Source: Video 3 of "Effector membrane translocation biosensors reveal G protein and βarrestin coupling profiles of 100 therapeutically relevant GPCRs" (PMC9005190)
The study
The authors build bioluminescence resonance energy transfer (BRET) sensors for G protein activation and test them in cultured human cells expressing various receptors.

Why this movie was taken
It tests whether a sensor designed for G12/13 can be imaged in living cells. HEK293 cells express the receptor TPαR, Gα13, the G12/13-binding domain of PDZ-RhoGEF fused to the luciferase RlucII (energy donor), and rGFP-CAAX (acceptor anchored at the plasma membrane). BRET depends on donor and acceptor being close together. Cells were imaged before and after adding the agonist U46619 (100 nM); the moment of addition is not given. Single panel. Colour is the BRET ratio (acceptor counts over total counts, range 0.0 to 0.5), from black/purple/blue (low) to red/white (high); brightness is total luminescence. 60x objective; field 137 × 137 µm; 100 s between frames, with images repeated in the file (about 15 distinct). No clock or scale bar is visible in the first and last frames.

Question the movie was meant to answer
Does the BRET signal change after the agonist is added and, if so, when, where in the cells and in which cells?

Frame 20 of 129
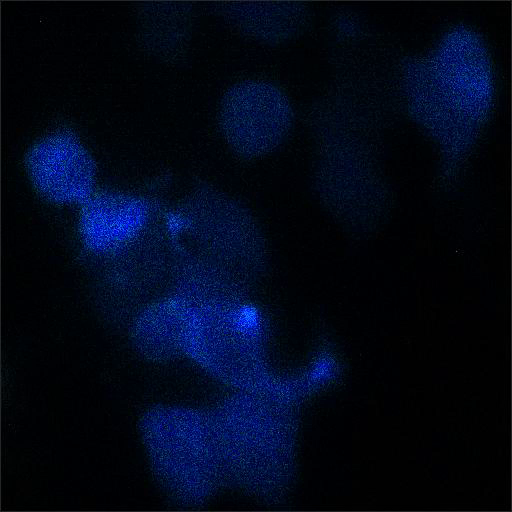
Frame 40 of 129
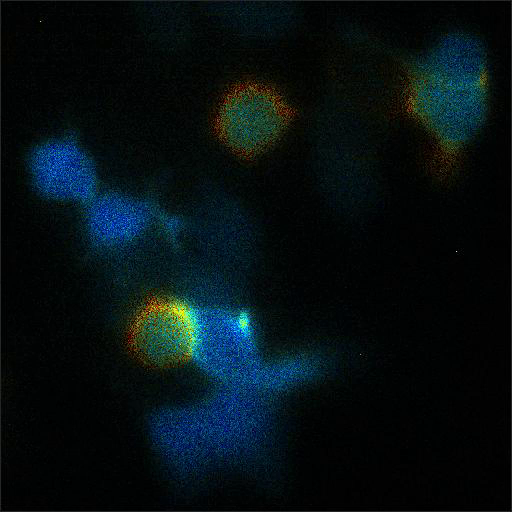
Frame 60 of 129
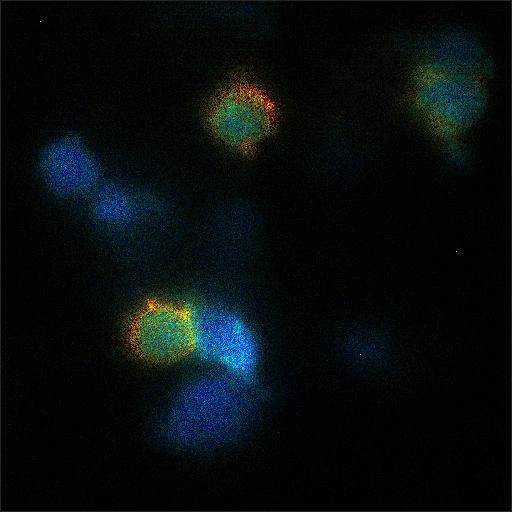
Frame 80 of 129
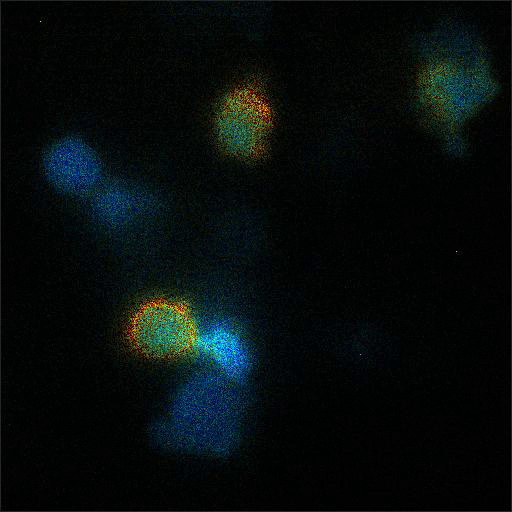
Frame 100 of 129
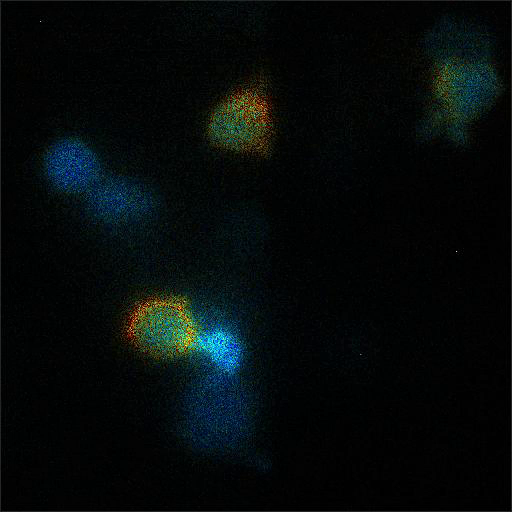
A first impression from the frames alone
Strong contraction occurs in cells with a weak sensor signal, while the strongest responder hardly shrinks. Frames: the cluster cell with the highest ratio keeps nearly the same round outline from frame 40 to 80. In the same period the low-ratio neighbour withdraws its process and the broad low-ratio cell collapses to a compact oval. Knowledge: the G12/13-binding (RGS-like) domains of RhoGEFs are used to block G12/13 signalling, because they occupy active Gα13 without activating RhoA. Inference: where the sensor captures most of the Gα13, it may uncouple Gα13 from endogenous RhoGEFs, whereas low-ratio cells contract through free G12/13 or Gq. The main alternative is that the responders were already round and had little left to contract. Bright low-ratio cells also contain donor domain, so a buffering model must explain why they are not protected. If the idea holds, the sensor changes the physiology it reports.

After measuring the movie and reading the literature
Sensor signal does not explain which cells contract
After the drug, two of three strongly lit cells, both already round, changed little while dimly lit cells pulled in, but the third, which was spread, pulled in too, so the movie does not show that the sensor blocks contraction.

First, what is missing: these movies contain no titration of the sensor domain, no binding-dead domain, no RhoA readout and no inhibitor. Whether the sensor blocks contraction cannot be tested here.

The first reader saw weak-signal cells contract while the strongest responder stayed the same size. The contrast is real for two cells. The file holds 13 images and the colour jumps at frame 40. By threshold radius, the isolated round cell and the cluster responder lose about 5% from frame 35 to 75, while the low-ratio neighbour and base together lose half their area. The retracting process and corners are plain to see. An edge measure that ignores brightness gives a 16% loss for the isolated cell, so "hardly shrinks" is partly due to thresholding.

The contrast fails in the third responder. The far-right cell was spread and its rim became as red as the others (0.62, against 0.68 and 0.56). Its lower part then shrank from 405 to 332 um2 by frame 75 and to 248 by 125. So 2 of 3 strong responders changed little, both already round, and 1 of 3, the spread one, contracted. Its body ratio is only intermediate and another cell overlaps it.

Initial shape is therefore the simplest account, but one measurement goes against it: the round low-ratio cell shrank by 28% and also shrank by the brightness-independent edge. Shape alone cannot explain that cell.

Donor brightness does not settle the matter. Three of five shrinking low-ratio cells were brighter than both round responders; one lay between and one was dimmer. The trend across 11 spots is not significant.

In Video 1 the single strong Gq-sensor responder contracts by 34%; in Video 2 both cells shrink alike, beginning before the colour change. These are different sensors, hence indirect controls.

The paper uses Video 3 to show recruitment and says truncated effectors limit interference. Its figures validate or titrate the sensor in bulk, not contraction. Blocking contraction with a RhoGEF domain is known for p115-RhoGEF in endothelial cells, attributed to GAP activity, which PDZ-RhoGEF did not show in vitro.

My reading is initial shape plus uneven expression and outline bias, about 55%. Sensor buffering is about 10%: not excluded, not supported. The claim covers about eight measured cells in one field. Matching spread cells for shape and titrating the domain would decide.

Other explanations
Probabilities here are for each as the main explanation, with the remainder unresolved.

1. Sensor domain captures Galpha13 and protects strong responders, about 10%. For: A and B change little (2 of 3); F shrinks although round; a p115-RhoGEF RGS domain blocks contraction in HUVECs. Against: E, with a rim as strong as B, contracts (1 of 3); 3 of 5 low-ratio cells have more donor light than both round responders and still shrink; the p115 effect was attributed to GAP activity, which PDZ-RhoGEF did not show in vitro. Competition by binding remains possible. Dim cell H agrees with it.

2. Outline bias from fading and membrane brightening, about 15% as main cause. For: most cells fade and A brightens; A shrinks 16% with the brightness-independent edge, so its stability is partly a threshold effect. Against: process and corners visibly retract, and F still shrinks with that edge.

3. Low-ratio cells lack acceptor or transfected Galpha13 but contract through Gq or endogenous G12/13, about 15%. TPalpha activates both in HEK cells. No acceptor image or Gq block, so untested.

4. Receptor/Galpha13 overexpression rounded A and B beforehand, about 5%. No clearly raised basal ratio (0.16 in both, others 0.13-0.19). Untested.

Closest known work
PMC5837189 (opened) is nearest: a membrane-bound p115-RhoGEF RGS domain abolishes the Galpha13 sensor response and prevents thrombin-induced contraction of HUVECs. Same: a RhoGEF G12/13-binding domain blocks contraction. Differs: p115, membrane-targeted, attributed to GAP activity, with a control construct. Left as new: only the untested possibility that the PDZ-RhoGEF reporter does this by competition.

PMC9700851 (opened): TPalpha, U46619, Galpha13 and RH-RhoGEFs in single-cell FRET; long-lived PDZ-RhoGEF complex, no in vitro GAP activity. Passages read do not test contraction.

PMC2681257 (opened): TPalpha in HEK cells couples to Gq and G12/13-RhoA. No sensor.

PMC9504244 (opened): GPR55 agonist rounds HEK293 cells through RhoA-ROCK, maximal at about 5 min, about 80% of cells. Same response, different receptor, no sensor buffering.

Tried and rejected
Fixed and relative thresholds, radial threshold and steepest-edge radius were compared. Pre-jump watershed area of B (615 um2) was not used because it includes a dim neighbour. Steepest-edge values for C, D and late E were not used as sizes because centres were fixed. The argument that contracting cells generally have more donor was dropped: it holds for 3 of 5. The tall dim cell (ratio index 0.34) fades too much to measure. Colour was used as a ratio index because no colour map was supplied.

